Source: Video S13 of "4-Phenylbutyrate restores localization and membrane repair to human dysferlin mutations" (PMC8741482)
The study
Dysferlin is a muscle membrane protein involved in membrane repair. The authors test whether the drug 4-PBA affects the localization and function of dysferlin missense mutants, in cultured cells and in MMex38 mice (dysferlin L1360P).

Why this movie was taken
It belongs to a set comparing wild-type and MMex38 mice given plain or 4-PBA drinking water. This one should be a fibre isolated from the EDL muscle of a male wild-type (+/+, C57BL/6NJ) mouse given 4-PBA (2 mg/mL) for 48 h. Green is FM1-43, a dye that normally does not cross the membrane, present in the calcium-containing bath. A 405 nm laser wounds the membrane for 5-10 s; the white arrow most likely marks the site. Confocal, single panel, about 1.1 s per frame for about 3 min, starting before wounding. No scale given.

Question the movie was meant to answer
How does FM1-43 fluorescence in the fibre behave, where and over what time, after laser wounding?

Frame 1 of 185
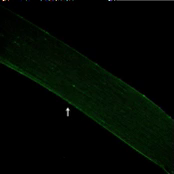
This is a single muscle fibre from the mouse EDL, a multinucleated cell packed with contractile myofibrils and enclosed by the sarcolemma, which dips inward as the T-tubule network. Contraction strains that membrane, so fibres must reseal tears quickly. In other work, calcium entering through a tear triggers resealing, with dysferlin, annexins and MG53 helping membrane gather and fuse at the lesion. The laser will wound the sarcolemma, probably at the edge marked by the arrow. FM1-43 fluoresces weakly in water and brightly in lipid, so dye that enters through the hole will light up internal membranes, and its spread reports how long the breach stays open. This fibre should be wild-type, with normal dysferlin, treated with 4-PBA, so it tests whether the drug itself alters normal repair.

At present the fibre appears intact. FM1-43 outlines both edges as thin lines, as expected for dye held in the outer leaflet of the sarcolemma, while the interior stays dim and no bright patch sits beside the arrow. The faint interior signal, slightly stronger along one half of the fibre, could be T-tubule labelling, out-of-focus surface membrane or autofluorescence. The few bright puncta are possibly endocytosed dye. This is the baseline for judging entry.

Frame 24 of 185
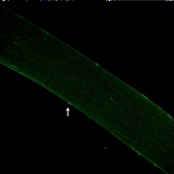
The laser has now wounded the sarcolemma at the arrow, abruptly at about 6 s, and FM1-43 has begun to collect there. From one frame to the next, a small patch just inside the arrowed edge darkens to about half its earlier brightness and the membrane line beside it dims, most likely because the 405 nm beam bleached dye and autofluorescence, though local damage could contribute. The patch then mostly refills over some 20 s. A compact bright spot appears on the membrane at the same site, passes the pre-wound brightness by about 14 s, and is still small at about 26 s.

FM1-43 is probably binding exposed or newly gathered membrane at the lesion. Because the signal stays at the edge with no bright plume into the fibre, dye entry so far is slight. That fits a small or quickly closing hole, but it is too early to call it sealed. A central punctum dims and another appears nearby at the moment of wounding, probably a slight focus shift, perhaps a small movement of the fibre.

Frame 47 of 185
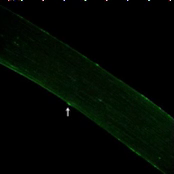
The lesion keeps gathering FM1-43 but the dye stays confined to it, so the wounded sarcolemma is probably admitting little or none into the fibre. Between about 26 and 51 s, the spot at the arrow brightens gradually and widens slightly, without a burst or an inward-moving front. The dye is probably labelling membrane at the injury: exposed internal membranes such as T-tubules, or vesicles and folded sarcolemma drawn together by repair. Continued slow brightening means sealing cannot yet be declared, since a small leak or slow binding at a closed lesion would look alike.

A faint haze just beneath the sarcolemma beside the wound looks a little stronger. It could be dye spreading locally, but similar haze further along the edge makes a change in focus or membrane tilt equally plausible. In mid-fibre, one punctum fades while another emerges, the two briefly visible together; this favours slow focal drift over a moving vesicle.

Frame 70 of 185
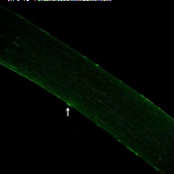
The wounded fibre is now gaining FM1-43 just beneath the lesion, still without passing it on to the core. Between about 51 and 76 s the spot at the arrow grows modestly, while the haze just inside it brightens by more than a third and reaches about a fifth of the way across the fibre. The edge on either side of the wound shows little matching change, so most of this gain belongs to the injury rather than to focus. The haze probably reflects dye that came through the breach and bound T-tubule or other nearby membranes, or membrane accumulating there during repair. A trickle through an incompletely closed hole would look the same, so sealing remains unproven.

Focal drift still acts elsewhere: the mid-fibre punctum fades, while the sarcolemma well away from the wound shifts slightly outward and changes its pattern of bright patches. Those distant changes are poor evidence for a spreading repair response. The dim fibre core shows that entry has stayed limited.

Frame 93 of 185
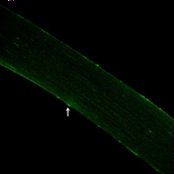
The sarcolemmal spot has nearly stopped gaining FM1-43, but the patch beneath it is still filling. Between about 76 and 101 s the compact spot at the arrow stays much the same in size and brightness, unlike its earlier growth. This plateau suggests that exposed or gathered membrane at the surface is close to saturated with dye, or that bleaching balances further binding.

The haze just inside strengthens by roughly a seventh, centred on the wound, while the core stays dim. The flanking sarcolemma does not brighten to match, so this is local to the injury: either a small continuing leak, or dye already inside moving between peripheral membranes. Uptake is slower than in the previous interval, which fits a breach that is closing or nearly closed. Farther away, one punctum disappears while another emerges and the sarcolemma changes its bright patches, which is probably focal drift. The fibre still appears to be limiting entry well, though this cannot show whether 4-PBA affects repair without the untreated fibre.

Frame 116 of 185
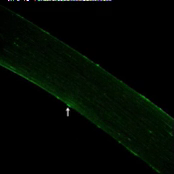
The wounded sarcolemma shows no sign of renewed rapid dye entry. Between about 101 and 126 s the FM1-43 spot at the arrow nearly keeps its size and brightness, now steady for about 50 s, and the patch just inside it gains only slightly and does not advance toward the dim core. The slowing of the patch, after its clearer growth over the previous 50 s, makes a substantial leak less likely and fits a closed or nearly closed breach, with dye retained in exposed or gathered membrane. A very slow leak partly offset by bleaching would look similar.

The clearest changes lie far from the lesion. Small puncta emerge gradually just inside the sarcolemma further along the wounded side, plain by about 114 s, and short streaks running along the fibre strengthen near the opposite edge. These could be endocytosed dye or membrane around nuclei or between myofibrils. With no trail linking them to the wound, and the focal drift already evident, they most likely came into focus rather than filled with dye from the lesion.

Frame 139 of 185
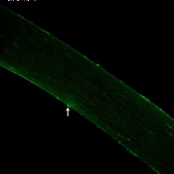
The wounded fibre still confines FM1-43 to the lesion and the margin beside it, so any entry remains very slow. Between about 126 and 151 s the compact spot at the arrow softens and blends into the haze just inside it, which looks slightly brighter and broader. No front moves toward the dim core. Dye may be passing from the lesion into neighbouring T-tubule or other peripheral membranes, or membrane gathered during repair may be loosening and spreading. A small residual leak would look similar, so this slightly weakens the earlier case for a fully closed breach.

Focal drift could also soften the spot. Far from the wound, a punctum inside the fibre fades while others near the wounded-side sarcolemma sharpen, and haze persists along that margin well away from the lesion. The change at the wound is too small to separate confidently from this drift, whereas the lack of dye deep in the fibre is robust.

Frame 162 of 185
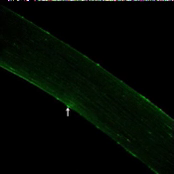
The wounded fibre keeps FM1-43 at the injury, but the dye beneath the lesion is still slowly increasing. Between about 151 and 176 s the sarcolemmal spot holds steady, while the diffuse patch just inside it becomes a little brighter and now reaches about a quarter of the way across the fibre. The sarcolemma on either side does not brighten with it, so focal drift alone is a poor explanation. Either a small leak persists, or dye already inside is passing into deeper T-tubule or other membranes behind a nearly closed breach. The rise is gradual and the core remains dim, so a large or growing influx is unlikely.

Elsewhere, the paired puncta deep in the fibre fade, while the subsurface puncta further along the wounded side persist. The sarcolemma there lies slightly further outward, and the optical section of the fibre has been widening slowly since wounding. That could be slight shortening, swelling or a change of focus, and nothing in it points to a repair response far from the wound.

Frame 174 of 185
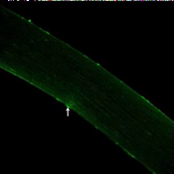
The wounded fibre continues to load FM1-43 slowly beneath the lesion, with no sudden reopening of the breach. Between about 176 and 189 s the diffuse patch just inside the wound brightens by roughly a seventh in its deeper part and extends slightly farther inward, while the flanking margin hardly changes and the core remains dim. Slow entry through a small residual leak would do this, as would redistribution of dye already inside, or membrane still gathering behind a closed wound. A slight change of focus may add to it, as distant structures also change.

The opposite sarcolemma, far from the wound, gains a bright punctum at about 182 s, which strengthens within a few seconds and soon bulges just outside the membrane line. It could be a small bleb, a membrane fold or adherent debris that takes up dye, or it may be coming into focus. Over the same seconds, the subsurface puncta further along the wounded side and the short streaks near the opposite edge fade nearly away. Their loss while the lesion gains dye supports the earlier view that they were not filled from the wound.

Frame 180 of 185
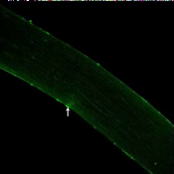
The wounded fibre moves slightly while the injured site holds. Between about 189 and 196 s, both margins of the fibre segment beyond the lesion shift together toward the wounded side, and bright patches on the wounded sarcolemma there creep toward the lesion. Shared movement of both membranes means the cell is bending, perhaps with very slight shortening, so earlier edge shifts blamed on focus may partly have been fibre movement. A weak contraction driven by residual calcium is possible, but passive relaxation or sliding of the isolated fibre looks the same.

FM1-43 stays in the spot at the arrow and the patch beneath it. Both look a little brighter, but a separate bright patch on the sarcolemma nearby brightens too, so some of this is probably the membrane moving through the focal plane. With no plume and a dim core, the lesion shows no abrupt reopening during this gentle movement. One interior punctum fades and others emerge far from the wound, most likely for the same reason.

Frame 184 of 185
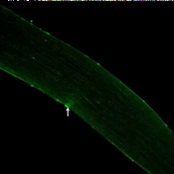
The fibre bends further while the lesion still holds. Between about 196 and 200 s, both margins in the segment beyond the injury swing toward the wounded side; the opposite sarcolemma sweeps most at its far end, about twice as far as the wounded side there. Patches along the wounded sarcolemma beyond the lesion have drawn closer to it, while patches on the opposite side have spread slightly apart, as expected when a rod bends toward the wounded side. Bending therefore explains most of the movement, probably with tilt through the optical section, although slight shortening could contribute. Puncta fading at that end and emerging mid-fibre fit the tilt. Residual calcium could drive weak contraction, but passive shifting explains it equally well.

FM1-43 remains in the arrowed spot and the patch inside it, which is marginally stronger, with no plume or brightening confined to the core. After more than three minutes, dye entry is restricted but perhaps not completely stopped, and the labelled membrane lies at a closed or nearly closed breach. Any 4-PBA effect needs comparison with untreated fibres.

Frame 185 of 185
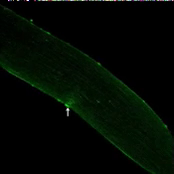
The fibre makes its last visible movement within about a second, and the lesion still holds. The wounded-side sarcolemma now swings inward toward both ends of the visible segment, and the opposite margin also draws in beyond the wound, so the fibre looks narrower at its ends than in the middle. Shortening alone should thicken a muscle cell, so its ends are probably tilting out of the optical section as it bends. An interior punctum vanishes toward one end while two mid-fibre puncta sharpen, which fits that tilt. Patches on the sarcolemma also creep slightly toward the middle, so slight shortening remains possible. Neither motion proves calcium-driven contraction.

At the arrow, the FM1-43 spot and the patch inside it look brighter and better defined; a gain this sudden is more likely sharper focus than new entry, and the core is dim. Over the whole movie, the spot gathered dye mostly within the first minute or so, but the patch beneath it kept strengthening slowly and now reaches about a third of the way across the fibre. That favours early restriction of entry with a small continuing leak or inward redistribution of dye.

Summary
A muscle fibre must reseal tears in its sarcolemma quickly. In other work, calcium entering the wound recruits dysferlin and annexins, and annexins form a repair cap within seconds (PMC7565960, PMC9431694). FM1-43 brightens in lipid, so dye entering a breach reveals itself by labelling internal membranes.

Before wounding, this fibre carried dye mainly along its sarcolemma. The laser struck at about 6 s, leaving a small dark patch, probably bleached, which mostly refilled by about 26 s. A compact FM1-43 spot passed its starting brightness by about 14 s, grew until about 76 s, then held nearly steady for about 100 s. A patch beneath it brightened fastest at about 51 to 76 s and more slowly afterwards, spreading from about a fifth to a third of the way across the fibre by the end, at about 201 s. The core stayed dim. The fibre probably restricted entry early, but a small leak or inward redistribution of dye seems to have continued. Its optical section also widened by about 12%, and from about 189 s it bent visibly.

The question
The movie answers this largely. After wounding, FM1-43 gathers at the arrowed sarcolemma, rises mostly during the first minute or so, then nearly levels off there. The patch just inside keeps rising slowly, and no front reaches the core. Frames 1, 24, 47 and 70 show baseline and rise; frames 93 and 116 show the spot's plateau; frames 139, 162, 174 and 184 show the patch still strengthening.

Bleaching, focal drift and late bending limit a precise time course. Among companion movies, the fibre listed as untreated MMex38 develops a large bright plume, with about five times the relative gain around the wound seen here, while those listed as untreated wild type and treated MMex38 gain about as little as this one. That fits this fibre repairing normally, as healthy fibres elsewhere show minimal FM1-43 influx (PMC4992861). One fibre per condition cannot show whether 4-PBA alters repair, and genotype and treatment are inferred from file order.

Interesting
1. The lesion keeps two parts: a sarcolemmal spot that plateaus and an inner patch that keeps growing, clearest in frames 174 and 184. They may be a repair cap and labelled T-tubules beneath it. The difference in timing is fairly certain, the identities uncertain. Imaging tagged dysferlin or annexin with a T-tubule marker in z-stacks, then removing dye from the bath after a minute to see whether the patch still grows, would test for a leak.

2. The fibre's section widens steadily after wounding and the fibre bends late, between about 189 and 201 s. The movement is certain; slight contraction driven by residual calcium, swelling or focus could explain the widening, and passive shifting the bend. Calcium imaging, a myosin inhibitor and unwounded controls would separate them.

3. A punctum appears on the opposite sarcolemma at about 182 s and by frame 174 bulges slightly outside it. It could be a bleb or a vesicle being shed, but debris or focus is equally likely, so confidence is low. Rapid z-stacks with a phosphatidylserine marker, in wounded and unwounded fibres, would help.

